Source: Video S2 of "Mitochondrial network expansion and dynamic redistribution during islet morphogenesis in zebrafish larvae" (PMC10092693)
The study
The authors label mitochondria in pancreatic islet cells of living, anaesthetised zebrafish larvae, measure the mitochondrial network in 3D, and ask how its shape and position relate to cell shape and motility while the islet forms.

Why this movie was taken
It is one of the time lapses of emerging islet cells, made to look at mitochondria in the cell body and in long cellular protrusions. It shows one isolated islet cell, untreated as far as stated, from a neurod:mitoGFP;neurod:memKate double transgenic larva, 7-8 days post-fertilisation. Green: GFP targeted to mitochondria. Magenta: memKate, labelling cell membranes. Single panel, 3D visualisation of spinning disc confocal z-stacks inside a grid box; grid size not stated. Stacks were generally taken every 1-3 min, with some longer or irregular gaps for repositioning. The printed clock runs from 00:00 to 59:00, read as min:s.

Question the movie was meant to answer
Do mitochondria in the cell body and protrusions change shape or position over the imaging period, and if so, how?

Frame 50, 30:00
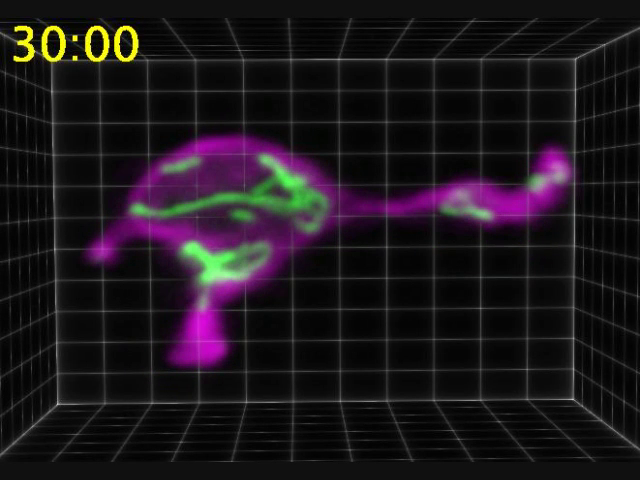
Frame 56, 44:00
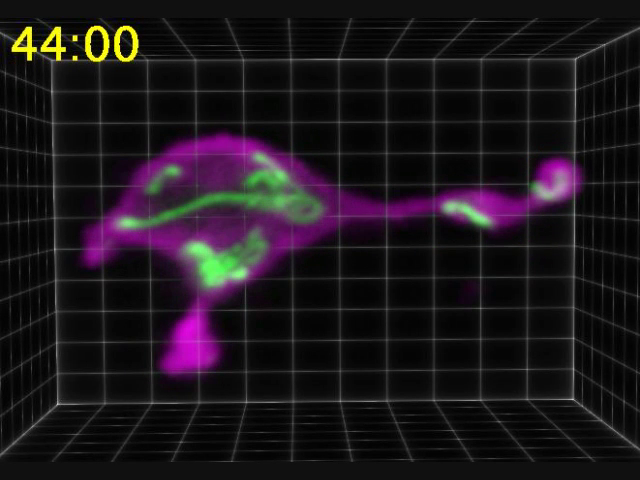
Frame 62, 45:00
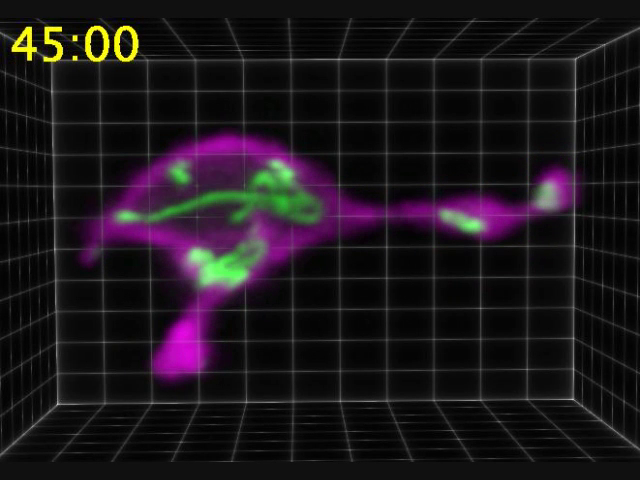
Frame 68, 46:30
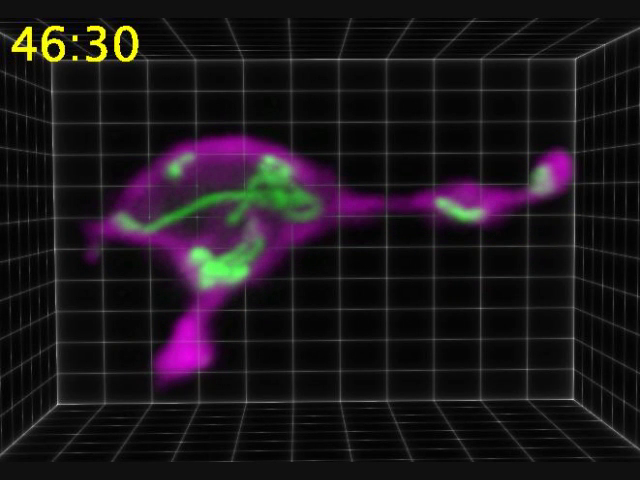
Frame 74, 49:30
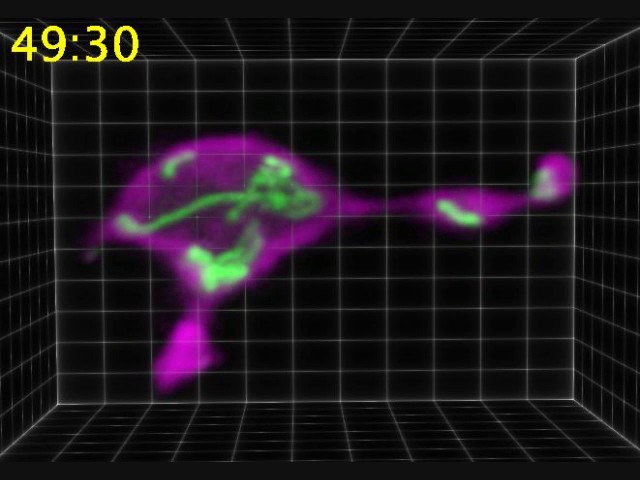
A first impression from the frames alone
The distal process changes into two membrane beads, each centred on a resident mitochondrion and joined by a thin bridge. Seen: up to 30:00 the membrane between swelling and tip is thick and bent. The swelling's mitochondrion sits toward its bodyward side, and much of the membrane-rich segment beyond it has no mitochondrion. From 44:00 onward that segment is a thin bridge, the swelling is lemon-shaped around its mitochondrion, and the tip is a rounded head around its own. Both mitochondria barely move along the process, so membrane and cytoplasm seem to have gathered around them. Known: mitochondria are often found in varicosities of thin processes, and thin processes can bead under tension or stress. Inference: resident mitochondria may set where a bead forms or lasts, instead of being trapped in swellings that formed first. The change falls in the unseen 30:00-44:00 gap, so its order is unknown.

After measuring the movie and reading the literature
Islet-cell arm thins between two mitochondrion-bearing swellings
In one living zebrafish islet cell (1 of 1 with such an arm followed for an hour), the far part of a long arm becomes thinner between two swellings that each hold a mitochondrion, but swellings without a mitochondrion were also seen in the same cell, so there is no evidence that mitochondria decide where swellings form.

An islet cell in a zebrafish larva holds out a long arm with two mitochondria in its far half, one in a swelling and one at the tip. The first reader saw the arm become two beads joined by a thin bridge and proposed that the mitochondria decide where beads form or last.

No test of cause can be run on this movie: there are no raw stacks, nothing displaces a mitochondrion, and the change falls in a 14-minute gap. Everything below is one process in one cell.

The thinning is real in the rendering. Width between swelling and tip is 26-35 px at 10 of 10 early points and 16-24 px at 11 of 11 late ones, without overlap at five thresholds. The tip rounds up. Bleaching, saturation and stretching across the gap do not account for it. The mitochondria stay roughly in place, as the authors report for this cell.

The rest weakens. The swelling's membrane remains 8-16 px off its mitochondrion and the tip is no better centred; the swelling gains membrane signal but the tip loses it. A bright swelling already sat on the mitochondrion at 7:30-9:30. A mitochondrion-free membrane peak in the bend is present at 9 of 10 early points and brightens to 21:00 as the swelling fades. The lower process of the same cell carries a bulb without detectable mitochondrion at its end at 21 of 21 points, and it grew brighter. So swellings exist and change without a mitochondrion.

Two results go the other way. The bend mass, which lacked a mitochondrion, is the one that vanished, and the swelling's gain about equals the bridge's loss. A weak stabilising role is therefore not excluded.

Pose matters. Frames at 44:00 and 58:00 resemble each other more than their neighbours, and late bridge signal follows mitochondrial separation, so reversible tilt or deformation contributes; a flattened segment seen edge-on is possible.

Of two other movies, one shows a widened tip present from its first frame with mitochondria sliding inside, and one has no long process: 0 of 2 repeat it.

Best reading (inference, about 70%): ordinary remodelling of a motile process with anchored mitochondria. In zebrafish axons, pearls that travel, inflate and deflate within minutes are described, and large cargo in pearls is known. What remains new is only the cell type, with mitochondria labelled; the source figure S7B already shows the change without comment.

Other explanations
1) Viewing angle, tilt or drift alone: about 15%. For: 44:00 and 58:00 correlate 0.91 in green over the cell, above their neighbours 45:00 (0.69) and 56:30 (0.77); after 44:00 bridge signal falls as mitochondrial separation rises (Spearman -0.90, n=11), and the 58:00 bridge (23.6 px) is close to the thinnest early value (26.1 px). Against: no overlap at five thresholds at similar separations. A flat segment turned edge-on is not excluded; needs raw stacks.

2) Resident mitochondria set or stabilise the beads (first reader): about 10%. For: persistence of the two mitochondrion-bearing masses and loss of the other. Against: incomplete centring, tip loss, the mitochondrion-free lower bulb at 21 of 21 points, the bend mass at 9 of 10.

3) Phototoxic or tension-driven beading as sole cause: about 5%. For: the authors warn of phototoxicity with the 63x lens. Against: body mitochondria stay filamentous in the frames, and a swelling existed from the start. Not testable without an unexposed control.

4) Wrong frame order: considered because 44:00 resembles 58:00. In whole-cell green the best reordering shortens the path only from 3.48 to 3.18 and keeps early and late groups apart; in distal green and whole-cell red the best paths place 0:00 next to late frames, which I attribute to the 0:00 shift (inference). Fig. S7B uses the same labels for 44:00 and 59:00. Unproven.

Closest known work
Nearest opened: PMC12114523 (passages): zebrafish touch-sensory axons in vivo; travelling pearls, focal inflation/deflation, widening/narrowing and constriction over minutes; it cites that large cargo is often found within pearls and that membrane-skeleton rings expand as mitochondria pass. Same: dynamic swellings on a thin process in living zebrafish. Left as new here: the cell type (pancreatic islet) and having mitochondria labelled in the same movie; no mechanism.

PMC10092693 (source, opened): same cell; reports the fixed mitochondria, not the membrane change.

PMC5818004 (passages): zebrafish islet cells extend and retract fine protrusions; no mitochondria or beading in the passages read.

PMC6160218 (opening passages): mitochondria at varicosity/axon boundaries are shaped by available space, the reverse direction; cultured neurons, static.

PMC7886671 (passages): rapid reversible axonal varicosities under mechanical stress; neurons.

PMC11706780 (abstract opening; opened for 'mitochond', no match): membrane mechanics can explain axonal pearls.

PMC7105375 (abstract opening only, not opened): actomyosin rings control axon diameter.

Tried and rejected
Bleaching as cause of thinning: rejected, memKate elsewhere rises. Saturation: none. Threshold choice: thinning holds at five thresholds. Simple stretching between the mitochondria across the gap: separation 89.3 px just before, 89.7 after. Frame misordering: unproven. One bulge travelling off and back: my earlier reading, weakened because bend and swelling peaks coexist at 7:30-9:30. The automatic bridge-minimum finder sometimes fell on the wrong side of the swelling before 30:00, so fixed fractions between the two mitochondria were used. One-dimensional membrane peaks could not separate the bend from the tip mitochondrion at similar x, so the bend was retested in 2D. The first lower-bulb window covered only part; a check replaced it.

